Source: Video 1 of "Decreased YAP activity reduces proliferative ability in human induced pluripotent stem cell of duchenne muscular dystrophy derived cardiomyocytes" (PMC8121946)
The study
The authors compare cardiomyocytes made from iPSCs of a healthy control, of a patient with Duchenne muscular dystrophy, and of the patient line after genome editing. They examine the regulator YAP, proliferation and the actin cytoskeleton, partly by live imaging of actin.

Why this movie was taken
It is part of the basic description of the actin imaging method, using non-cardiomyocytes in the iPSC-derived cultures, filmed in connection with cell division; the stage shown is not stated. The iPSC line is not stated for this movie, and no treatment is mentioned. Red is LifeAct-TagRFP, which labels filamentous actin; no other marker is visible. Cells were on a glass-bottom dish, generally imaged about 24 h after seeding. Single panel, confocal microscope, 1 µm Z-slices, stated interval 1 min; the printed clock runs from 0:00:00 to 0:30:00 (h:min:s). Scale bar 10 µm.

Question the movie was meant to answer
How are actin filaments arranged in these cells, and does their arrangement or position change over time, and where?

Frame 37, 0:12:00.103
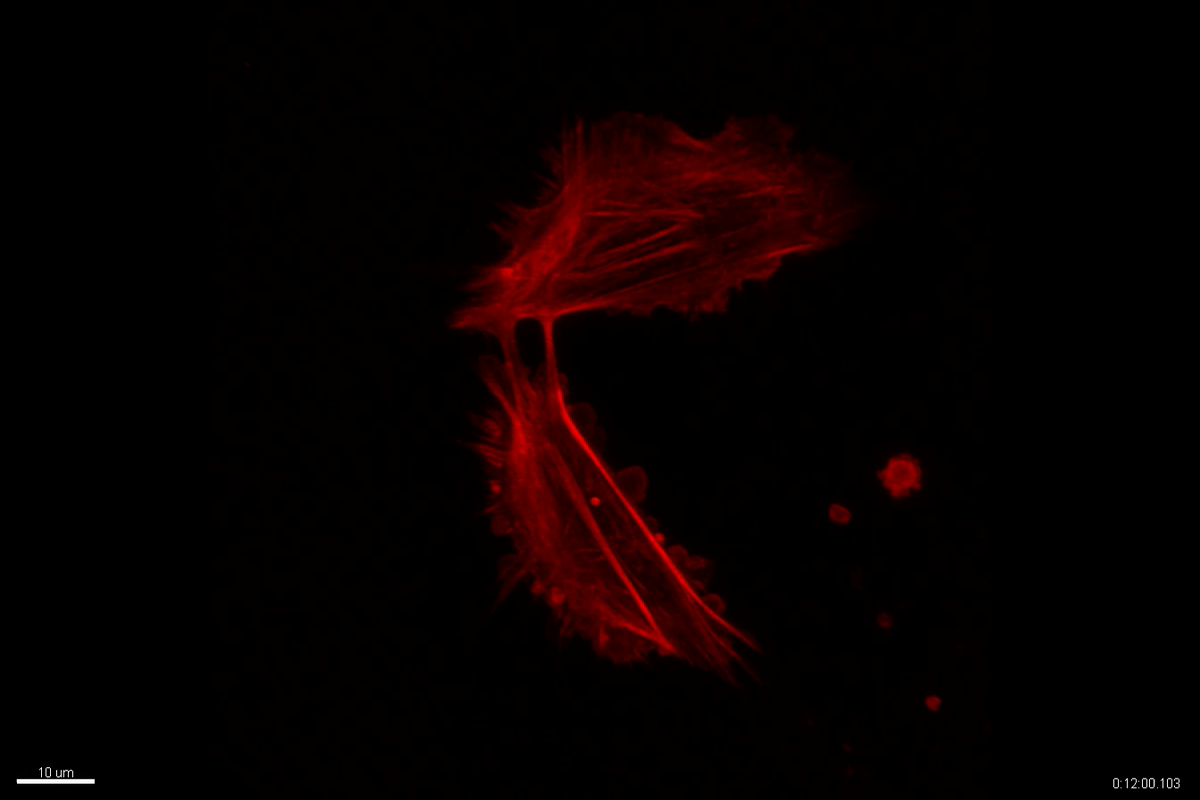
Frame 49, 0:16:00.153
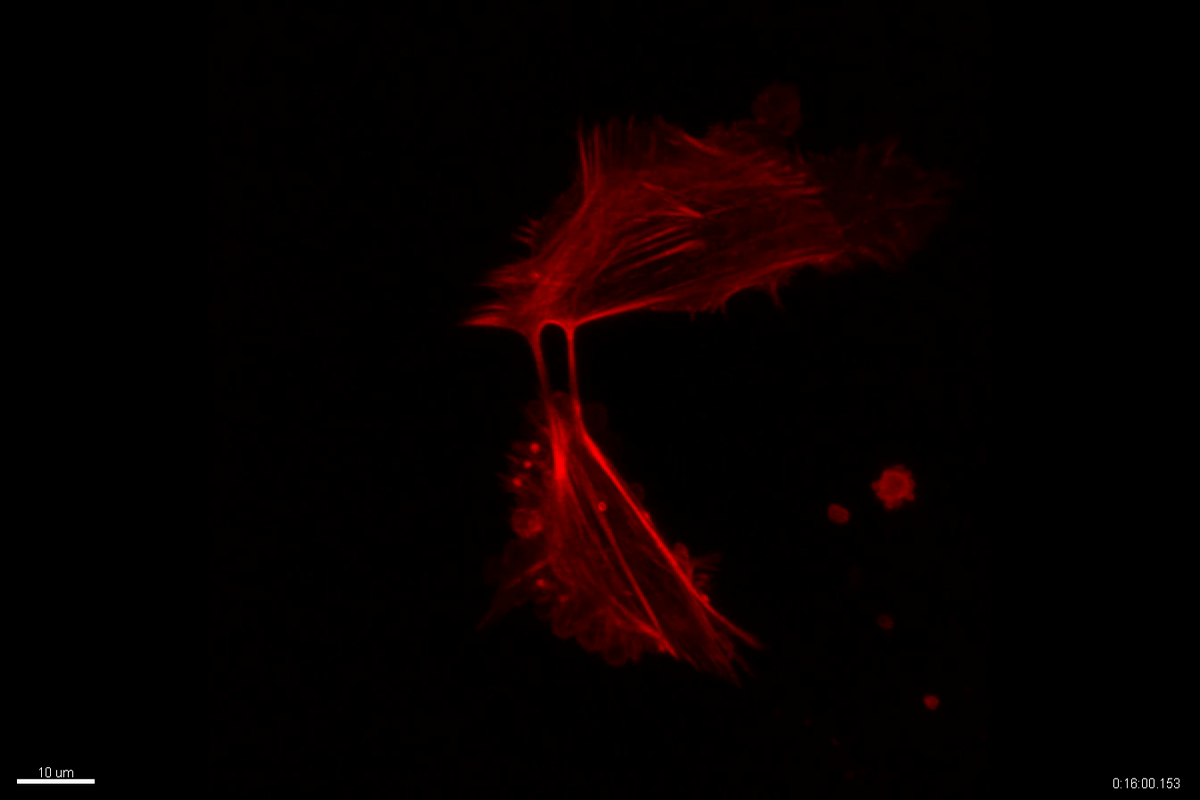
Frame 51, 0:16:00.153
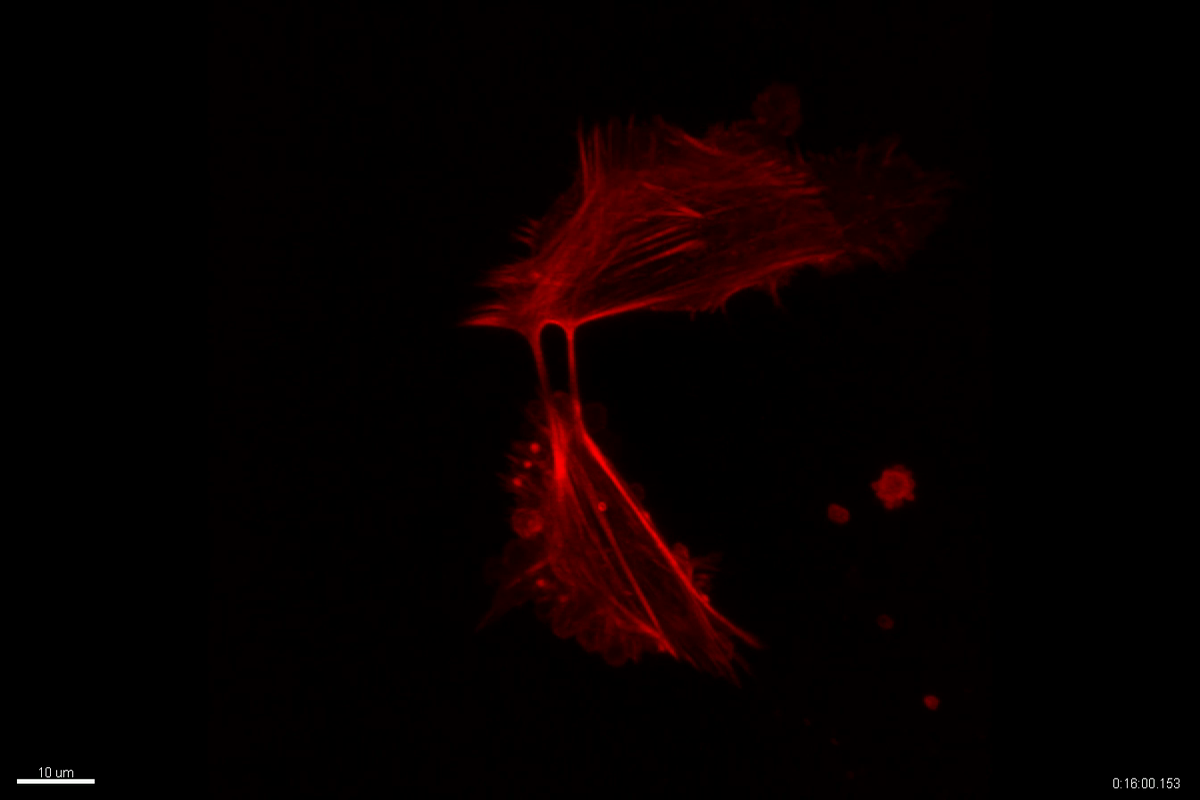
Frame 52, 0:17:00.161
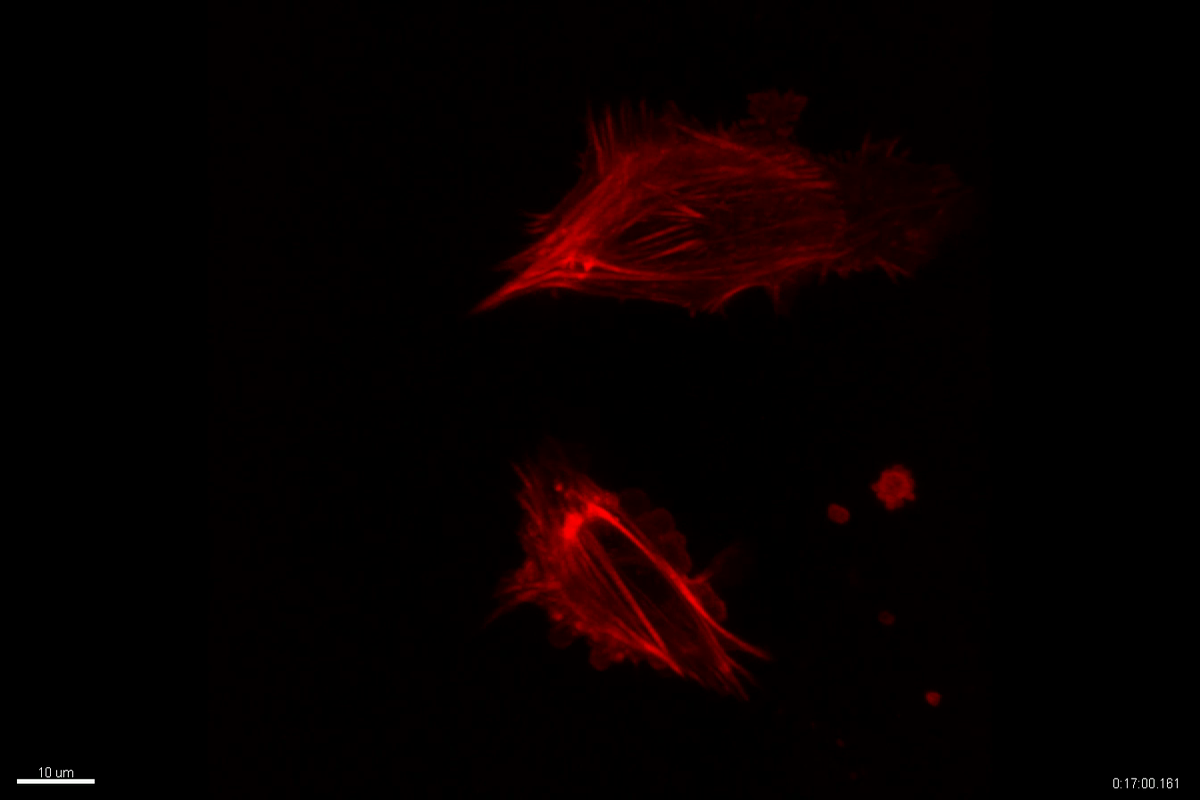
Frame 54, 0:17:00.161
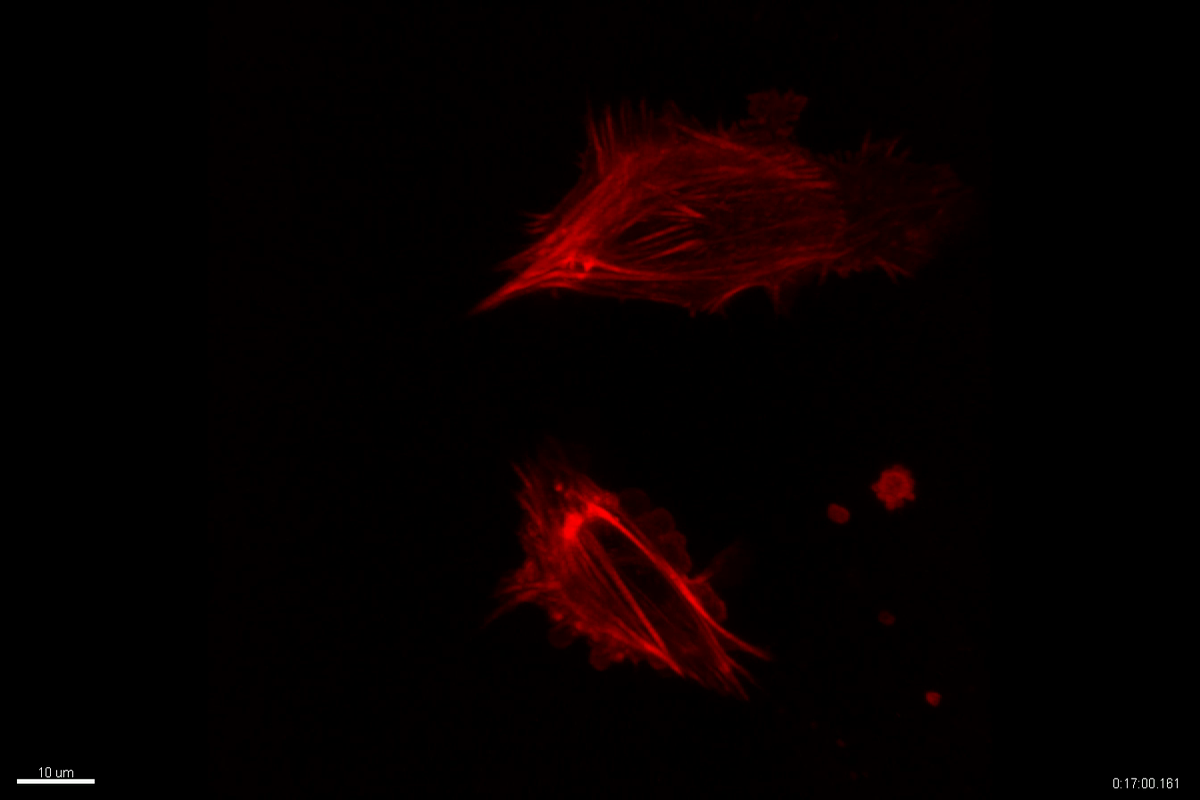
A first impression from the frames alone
The body-front boundary stays near the cell's former edge while the rear recoils about 20 µm. Frames: the dim front emerges at about 10-12 min past the former pointed end. Judged by eye on the contact sheets, the step then lies within several µm of that old edge and shifts only about 4 µm from 17 to 21 min, while the rear travels roughly 20 µm toward it. The step is convex and flanked by notches, like a cell outline, and fibres cross it only late. Inference: old adhesions at the former edge may act as a fence that holds the body's stress fibres while a new sheet grows beyond it. Alternatively, the dim sheet is a second, weakly expressing cell sliding under or over the bright one. That would also fit the dim lobe on the opposite side at 0 min, the actin band that separates it at 4-8 min, and the sheet appearing just as that lobe collapses. The notes favour a lamella but do not explain why the boundary is so sharp and nearly stationary.

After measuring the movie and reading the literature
Dim cell front meets a moving sharp border
In one cell filmed while pulling free from its partner, a faint new front spreads beyond the old edge and leaves a sharp border there, but the border is not a fixed fence: when the rear snaps in it moves about 5 µm forward with the cell body into the nearly still new front, then stalls and slowly fades.

What cannot be tested comes first: there are no Z-slices, nuclei, membrane or adhesion markers, so cell thickness, adhesions and one-cell identity are inferred. Everything below is one cell and one release event.

Two actin-labelled cells, joined by strands, pull apart. From 11 minutes the upper one sends a faint sheet past its pointed end, and the sheet meets the bright fibre-rich body at a sharp border. The first reader saw the border stay near the former edge while the rear recoiled, and suggested a fence of old adhesions, or a second cell.

The border is real: 1.7 to 2.3 times brighter on the body side from 14 to 21 minutes, changing over 1 to 2 µm. Repeated frames are ordinary padding of 31 time points. Particles give at most about 0.6 µm of drift during release, though they disagree with each other over the whole movie.

It is not stationary. It creeps before release, so that at 16 minutes it lies within 0.6 µm of the 10-minute edge in three of four measurable row bands and 2.6 µm ahead in the other. On release it advances 5.4 µm between 17 and 21 minutes. Patch tracking shows nearby body texture moving at the same pace, while the sheet hardly moves; the body front even comes past a spike on the sheet's rim that stays put. This meets the reader's own test against a fixed fence. Afterwards the border almost stops while texture further back arrives for about three more minutes. That could be resistance, or just the end of recoil.

Fibres do not match across the border at 15-19 minutes, and do at 21; earlier and later the test is uninformative. By eye a diagonal fibre reaches across by 17-18 minutes. The border fades to 1.45-fold by 29 minutes.

The simplest reading is a new lamella with the older body's rim carried over or into it. A second, overlapping cell remains possible: fibres do not match at first, the body passes a still sheet, and the opposite dim lobe collapses just before the sheet appears. Growth from zero length, fibres reaching across and fading speak against it. A converted bleb is also possible.

None of five other movies repeats the event; one shows dim lobes beyond a bright edge by eye. The paper prints the dim front unmarked and discusses only actin flow. The nearest opened work shows adhesions setting an advancing front boundary. What is left as new is a description of one modest event.

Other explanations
Probabilities with the best reading sum to 1.
1) Second, weakly labelled cell under or over the bright one: 0.13. For: sharp convex step, notches, no fibre match before about 20 min, body front moving past a still sheet, opposite dim lobe collapsing at 8-10 min just before sheet onset at 11 min. Against: sheet grows from zero length at the tip, a fibre reaches across and the step fades; the left lobe gathers into bundles running into the bright cell. Deciding test (Z-slices, nuclear label) cannot be run.
2) Bleb that turned into a lamella, leaving old cortex as the step: 0.10. For: smooth fuzzy outline at 11-14 min, a round disk at 15-16 min that becomes spiky by 17, blebbing sister cell. Against: steady growth over about 7 min.
3) Fixed adhesion fence, as proposed: 0.05. For: close to the 10-min edge at 16 min; almost still after 21 min. Against: it moves 5.4 µm with the body at release, the reader's own refutation. A fence that fails and re-forms near x=880 is not excluded.
4) Artefact (drift, stitching, repeat frames): 0.02. Drift at release is at most about 0.6 µm; the step is curved and follows the cell.

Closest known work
Nearest opened: PMC2535565 (passages): in spreading cells new adhesions set the lamellipodium/lamellum boundary, which advances towards them. Same: an actin boundary near the front, possibly adhesion-set, advancing in phases. Differs: flow boundary with adhesion markers; here a brightness step carried with the body after rear release, no adhesion marker.
PMC4766498 (opened, passages): in REF52 fibroblasts a radial fibre array re-forms about 10 µm behind a newly protruded edge. Same: fibre zone set back behind a new front. Differs: growth-factor or inhibitor pulses, no rear release.
PMC10881163 (abstract opening only): fibroblast protrusions and abrupt tail retraction; no step described there.
Left as new: only the descriptive sequence in one cell, step advancing past a still sheet on release and then stalling.

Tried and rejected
The first step detector jumped to internal fibres or the outer rim on some rows; the guided version searches only ±22 px around a guess, so small late shifts are weak evidence. Whole-window sheet tracking had weak correlation (0.5-0.8 at most times after release); the many-patch repeat agrees for the step and body but still loses many sheet patches, so no retrograde flow is claimed in the sheet. Fibre continuity is uninformative at 13-14 min and after 21 min. If the body slid over the sheet and the display were a sum, the strip should brighten; it fell from 44.8 to 38.0 at 17-20 min, but fading and unknown projection make this undecided. Brightness cannot separate one cell from two. Searches gave no direct match.

